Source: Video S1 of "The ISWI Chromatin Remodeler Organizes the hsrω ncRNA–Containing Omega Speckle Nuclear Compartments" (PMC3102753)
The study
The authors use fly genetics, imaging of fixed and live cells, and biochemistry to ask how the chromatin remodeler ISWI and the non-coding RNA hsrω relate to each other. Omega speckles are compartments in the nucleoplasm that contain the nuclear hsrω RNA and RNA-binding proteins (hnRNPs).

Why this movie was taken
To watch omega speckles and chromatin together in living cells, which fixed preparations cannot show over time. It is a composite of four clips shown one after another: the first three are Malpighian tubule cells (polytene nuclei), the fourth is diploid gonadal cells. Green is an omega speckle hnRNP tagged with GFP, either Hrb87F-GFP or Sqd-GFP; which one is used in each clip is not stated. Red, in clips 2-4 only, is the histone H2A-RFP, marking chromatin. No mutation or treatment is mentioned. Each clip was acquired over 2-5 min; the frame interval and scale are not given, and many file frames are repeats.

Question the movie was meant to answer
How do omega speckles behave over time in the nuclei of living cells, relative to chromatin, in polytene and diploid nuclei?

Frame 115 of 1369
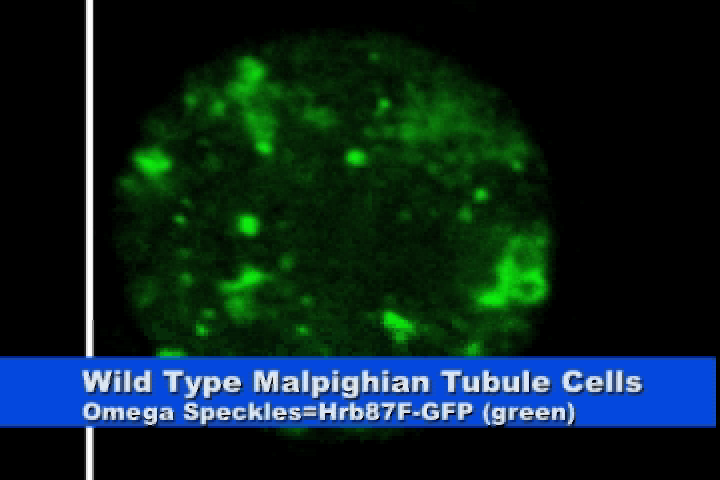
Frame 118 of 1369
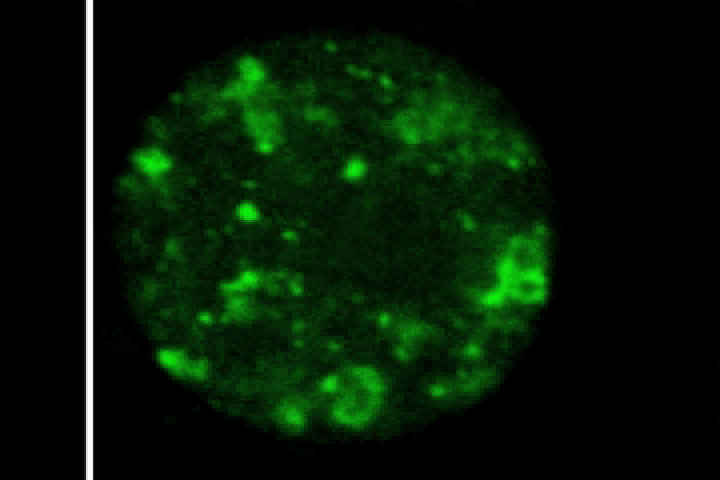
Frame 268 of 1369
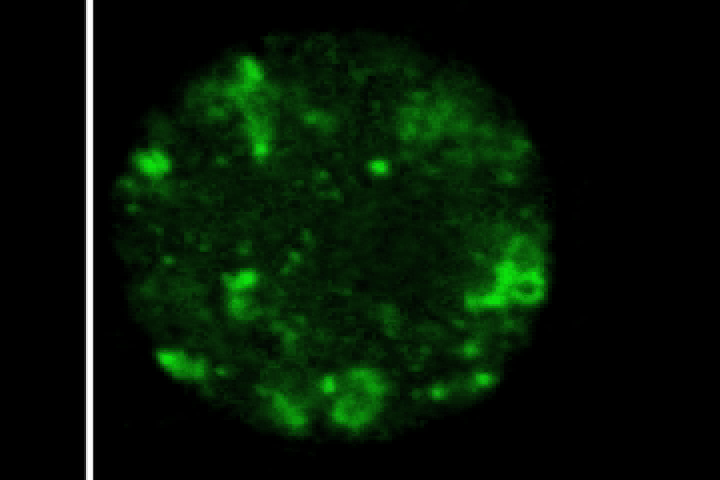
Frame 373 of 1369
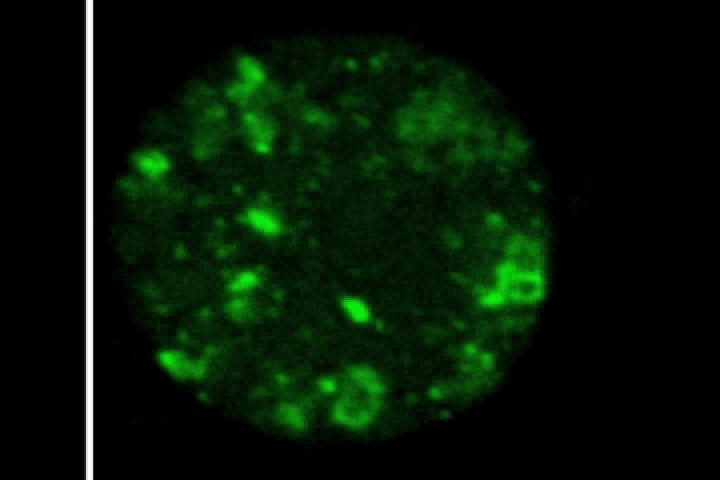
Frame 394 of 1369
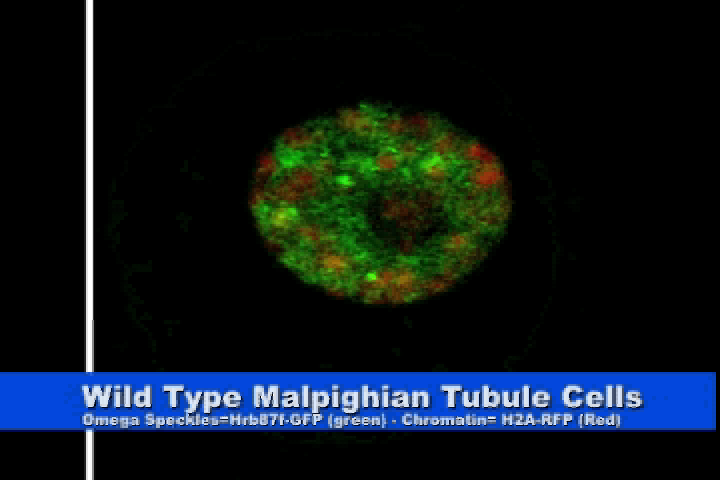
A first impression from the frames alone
One nucleoplasmic site alternates between a compact Hrb87F body and haze or small puncta. Seen: within a zone about a sixth of the nuclear width, there is haze (102), an irregular bright body (115), haze with small spots (118, 136), a compact body (169), only small puncta (203), a compact body (237), faint haze (268) and a compact body again (304, drifting by 338-372). Anchored neighbours stay sharp throughout. Inference: one body may be caged and moving in and out of focus, or hnRNP may repeatedly condense and loosen there. The abrupt 115-118 change, from a bright body to haze with separate spots, is the best candidate for real loosening. Omega speckles are known to be dynamic, but repeated assembly at one unmarked site would be notable.

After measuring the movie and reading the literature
Bright RNA-protein bodies probably drift through focus
In one living fly kidney-tubule nucleus, bright bodies carrying an RNA-binding protein seem to form and dissolve in one area, but they are several moving bodies that probably wander in and out of a thin optical section; depth, which would settle it, was not recorded.

The test that would settle this, a z-stack, does not exist. From one optical section we cannot tell a body that leaves the plane from one that disperses widely.

Omega speckles gather hsrω RNA and hnRNPs between chromosomes. The first reader saw a patch of one tubule nucleus alternate between a compact Hrb87F-GFP body and haze, and asked whether the proteins repeatedly condense and loosen there.

The alternation is real: the zone's peak swings several times between about 50 and 210 across nearly all-distinct frames. But it is not one body. Two bright bodies share the zone at 121-133 and 172-187. The proposed loosening at 115-118 follows two spots at 106, and two bodies are back at 121.

My first argument against loosening failed its own control. It took its background from inside the zone, so it would have missed material spread widely. With an outside background, 17 of 17 dim frames, in 5 of 5 episodes, still hold less signal than nearby bright ones. A larger box loses about 60k, while artificially spreading a body with an SD of 10-25 pixels loses 0.3-17k; an SD of 40 loses 43k. Loosening in place is therefore disfavoured, but wide dispersal is not excluded.

Motion is seen directly. One tracked body steps about 8 pixels per kept frame with a near-linear mean square displacement and no sign of a cage, while 3 of 3 anchored landmarks shift by 0.3 pixel at most. Two of two other chosen sites switch on and off too; the void never does, and an ordinary patch is bright in only 2% of frames. A random walk with assumed slab thickness gives 3-9 appearances per clip against 4-8 observed, but that shows sufficiency only, and the counts change with threshold.

Some results go against me. Haze is not consistently wider than the compact body, as simple defocus would predict. Bodies return at similar size, but near-saturation partly forces this.

I put passage of mobile bodies through the section at 75%, wide dispersal with rebuilding at 12%, and loosening in place at 4%. The claim covers clip 1's nucleus; one clip 3 nucleus is similar.

The paper already reports very rapid speckle movement in its Discussion and Video S1 legend, without tracking. The nearest independent paper opened, PMC535927, shows similar motion of other nuclear particles. A 2015 Chromosoma study of live omega speckles could not be read. What is left is a description of one patch, not a new phenomenon.

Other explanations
(a) Loosening and re-forming in place, material staying within about 25 px SD: about 4%. For: haze and spots at 118, 136, 202-214. Against: larger-box loss of about 60k against 0.3-17k in synthetic spreading; recovery by one kept frame at 118-121.
(b) Dispersal over about 40 px or more, or nucleus-wide, then rebuilding: about 12%. For: a synthetic SD 40 spread loses 43k in the same box, close to the observed 60k. Against: it needs rebuilding to similar size within one or two kept frames (292-298), though the real frame interval is unknown. Only z-stacks can separate this from the best explanation.
(c) Fusion and splitting: perhaps 30% as an addition to motion, not exclusive of it; shapes at 106-115 and 121-142 fit, but close approach looks the same.
(d) Drift, global refocus, bleaching or splicing as the main cause: about 2%. Against: landmarks, ring sharpness, distinct frames, late return to full brightness. Bleaching lowers totals slowly, but the peak effect survives a linear trend.
(e) Saturation and compression distort amounts, but do not create the events.

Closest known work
Nearest opened: PMC3102753 (source). Same movie, already reports rapid speckle movement. Left over: the measured on/off record at one zone and the signal-loss control, which are a description, not a new phenomenon.
PMC535927 (opened): 4-D tracking of vimentin bodies and beads in nuclei; confined, obstructed, free and directed motion along chromatin-poor tracks. Same kind of motion, other particles, with z data.
PMC3471959 (opened): micron beads caged in nuclei, hopping under force. Differs: our one tracked body showed no caging.
PMC5979594 (opened): TBPH joins omega speckles; no live motion in the passages read.
PMC9865238, PMC7151548 (opened): reviews; no site-specific reassembly in the passages read.
Not opened: Singh & Lakhotia 2015 Chromosoma, 'Dynamics of hnRNPs and omega speckles in normal and heat shocked live cell nuclei', seen only as a citation; by title the closest result, and it may already describe this.

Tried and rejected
Withdrawn: my claim that the a check zone total excludes loosening; its own background hides spread signal. Replaced by the outside-background larger-box test. Against a local nucleoplasm background the contrast is weaker and noisier (larger box 115k +/- 54k bright, 73k +/- 34k dim, r = 0.38).
Width as proof of defocus: not decisive, partly contrary. On-event counts: threshold-dependent; an ordinary patch still gives 2 events at 150 and 5 at 110. Timing: pairwise r -0.33 to +0.43, so full independence is not shown, only no common on/off.
Rejected: drift or global refocus, repeated frames. Not done: identity tracking through gaps, z motion, clips 2 and 4, calibration.

